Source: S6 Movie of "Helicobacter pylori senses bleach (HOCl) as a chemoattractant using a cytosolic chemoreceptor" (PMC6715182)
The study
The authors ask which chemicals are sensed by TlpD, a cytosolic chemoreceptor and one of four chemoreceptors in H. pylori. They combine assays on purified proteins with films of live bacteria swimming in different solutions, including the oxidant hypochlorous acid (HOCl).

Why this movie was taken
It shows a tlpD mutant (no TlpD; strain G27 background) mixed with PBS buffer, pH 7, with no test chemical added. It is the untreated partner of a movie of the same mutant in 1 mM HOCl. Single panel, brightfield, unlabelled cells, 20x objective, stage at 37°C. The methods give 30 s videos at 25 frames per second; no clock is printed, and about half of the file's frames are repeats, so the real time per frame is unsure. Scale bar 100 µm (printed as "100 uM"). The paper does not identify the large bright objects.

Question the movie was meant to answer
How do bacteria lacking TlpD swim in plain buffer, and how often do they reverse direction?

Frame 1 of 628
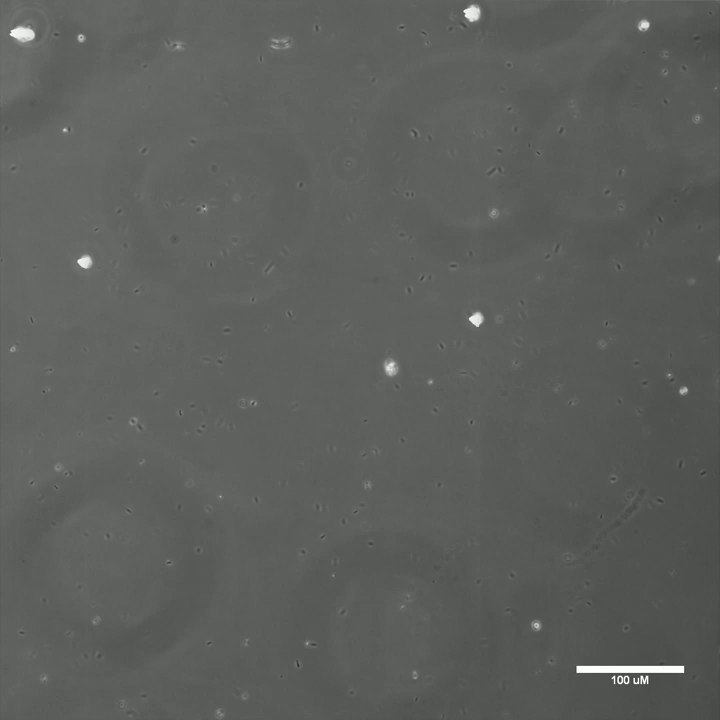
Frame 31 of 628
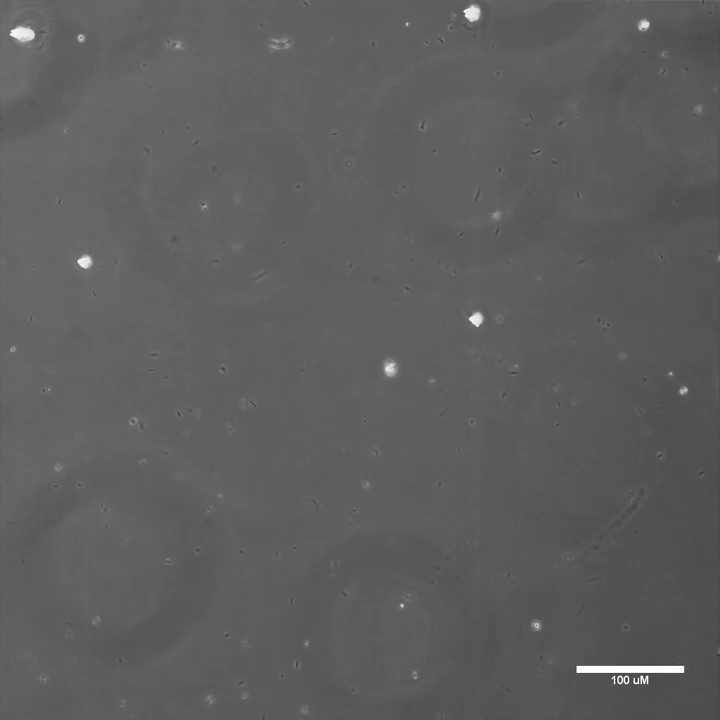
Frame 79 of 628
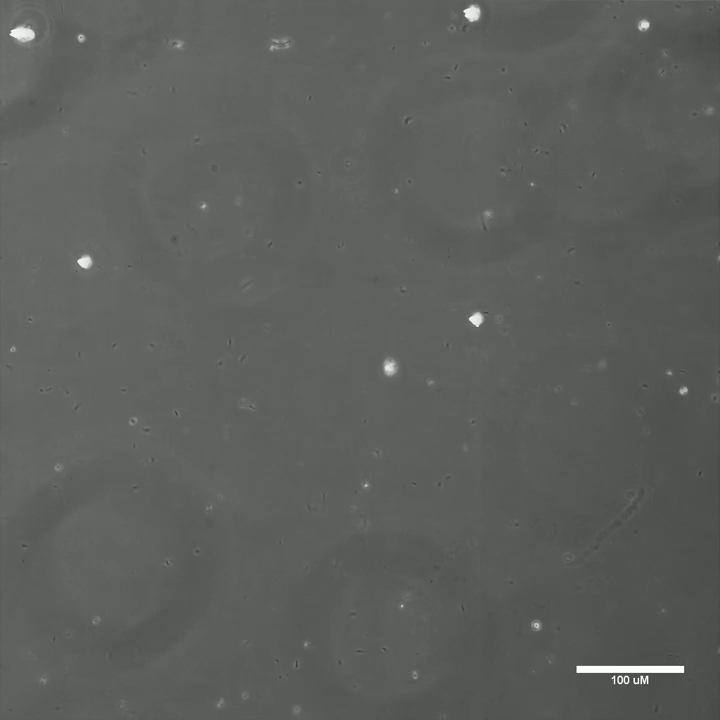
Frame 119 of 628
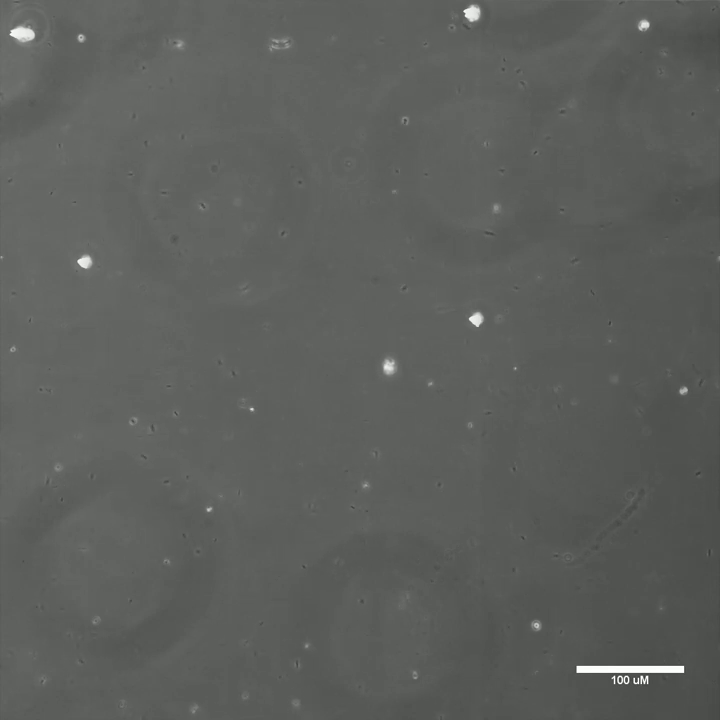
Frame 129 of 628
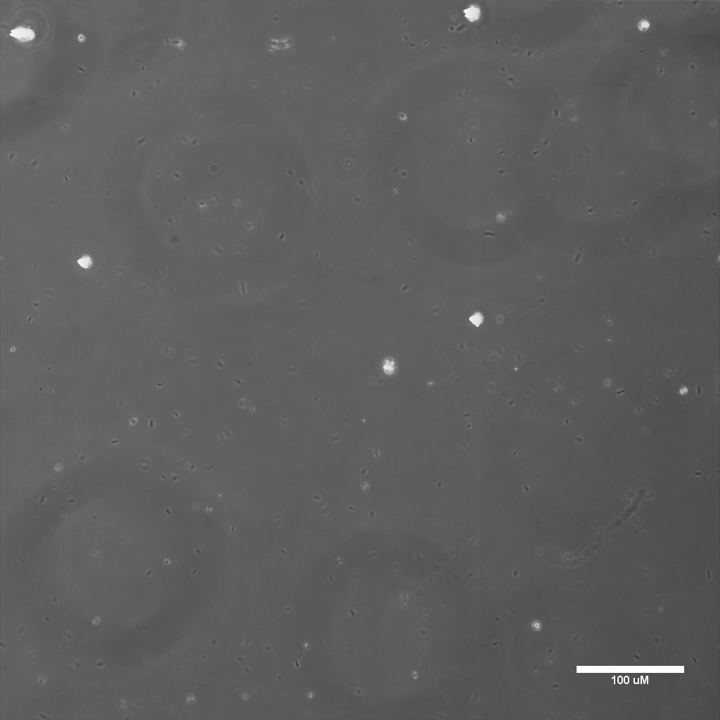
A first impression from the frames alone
A second, slow long cell may reverse pole direction: a switch the notes did not count. Seen across the sheets: a double-edged body about 10-12 µm long creeps down and leftward, then straight down (about 30 µm by frame 129, another 50 µm by 291), while its axis turns anticlockwise from oblique to vertical. After a messy interval at 305-335, an equally long body at the same place has a shallow opposite tilt and creeps left and slightly up, about 30 µm by 448. The notes follow only this last part (the elongated rod at 403-487). If it is one cell that kept turning anticlockwise, its leading pole has changed. That would be a reversal in a slow, filament-like cell, missed because it takes tens of frames. Inference: a lasting motor switch or competing flagella at two poles of an undivided cell. Alternatives are a swap with another cell in the gap, or a rapid clockwise turn. Its pace, about 0.2-0.3 µm per frame, is far below the roughly 2 µm per frame of ordinary runs.

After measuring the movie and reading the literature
A long slow cell bends, then turns sharply
One unusually long, slow Helicobacter cell swims along its own axis and turns sharply three times; in one turn the front end visibly bends first and stays in front, a second starts the same way, and in the third, the one asked about, the ends cannot be followed.

The test the claim needs, following each pole through frames 303-331, cannot be done in this movie. The first reader suspected that a slow long cell had exchanged its leading pole there. Whether it did remains open.

The body is one cell. It can be followed from frame 1 to about 617, and no second long body enters in the doubtful interval. In 10 of 10 runs it moves within 7 degrees of its own axis, while a fixed object shifts by at most 0.1 pixel, so it swims. It is about 2.4 times as long as its neighbours and about a third as fast. If the file plays at 25 frames per second, that is 5-11 um/s; the frame rate is inferred.

The slow turning described by the first reader is really three short events. The last, at 489-497, is clear. The front end swings upward through 70 degrees while the rear end hardly changes for three kept frames; then the rear follows and the cell leaves with the same end in front. The first, at 105-121, also begins with the front end bent by 64 degrees, but the cell swings back, bends the other way and then jumps 65 degrees in one kept step, so its end is unresolved. The middle one begins with the front end moving right, then passes through an arch, a sideways-shifted vertical rod and a bright spot, probably a tilted cell. Both ends are lost twice.

So the same end demonstrably stays in front in 1 of 3 turns. Bends of 34 degrees or more are otherwise found in 1 of 229 run frames, and that one has a small cell lying against the body. A rigid curved cell tilting in depth could still mimic some of the bending, and the apparent shortening after the last turn speaks for some tilt.

No other movie repeats or refutes this. One long curved body in the HOCl-treated tlpD movie is cut off by the edge; wild type and cheA were too crowded to score. With one cell, no role of TlpD can be argued.

Fig 5, S7 Fig and S2 Table report centroid reversal rates, not long cells or leading poles. The nearest paper, on bipolar H. suis, describes slow swimming with more reorientations; P. putida bends its flagellar bundle, not its body. What is left is a single long cell that appears to turn front end first by bending. High-magnification, depth-resolved films with flagellar and membrane stains would test it.

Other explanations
(a) Pole exchange at 303-331 (first reader): 0.4. For: large change of course, and H. pylori is known to run, reverse and reorient. Against: the event is not one small continued rotation with motion reversed; 1 of 1 fully readable turn keeps the same front end. Not excluded.
(b) A lasting slow motor switch: 0.05 or less; the event is over in about 28 frames.
(c) Two cells swapping: 0.03; none enters. Small cells touch it at 363-369 and 379-385 and leave.
(d) Drift or debris: 0.02.
(e) Bends are a rigid curved or helical body seen from another side: 0.3. For: the cell tilts, and its apparent length falls after turn 3. Against: 1 of 229 run frames reaches 34 degrees, and that one has a neighbour; in turn 3 the front rotates while the rear does not.
(f) Compression: whole-frame jumps at 127/129, 255/257, 383/385 and 511/513, none in the turns; blocks may still distort faint frames 105-121.

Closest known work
Nearest: PMC6158295 (opened, passages): bipolar H. suis, 6-10 um, swims slower and reorients more when both bundles are extended or both wrapped. Same: slow, long, reorienting Helicobacter. Differs: flagella were seen; no body bending in the passages read.
PMC10058440 (opened, passages): H. pylori run-reverse-reorient with an unbundled state between runs; normal cells.
PMC5435708 (opened, passages): lengthened E. coli shift to run-and-stop/reverse with restricted turning; here a long cell makes large turns.
PMC3731275 (opened, passages): H. pylori minC filaments spread half as far in soft agar; no single-filament swimming in the passages read.
PMC5711944 (opened, passages): P. putida bends its flagellar bundle, not its body, when going from pull to wrapped, with no reversal.
PMC7834020 (opened, passages): H. pylori pusher and puller speeds differ.
PMC7332011 (abstract only): C. jejuni opposed flagella.
Left as new: front-end body bending at the start of 2 of 3 turns in one long H. pylori cell.

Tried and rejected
Forward tracking through 371-475 jumped to another object; redone backward. The first drift test gave NaN; redone, with one of four patches clean. Bend fit failed at 307-309 and crashed within 333-369. Dark-object linking missed most of the known cell; the line filter found it, and its first version printed nothing. S7 hit at (315,501) and S4 object at (235,132) are bright blobs. The 77-degree bend at frame 17 was traced to a small neighbour. Reading turn 1 as clean was dropped: it is partly undone. A lasting slow reversal was dropped as unproven.

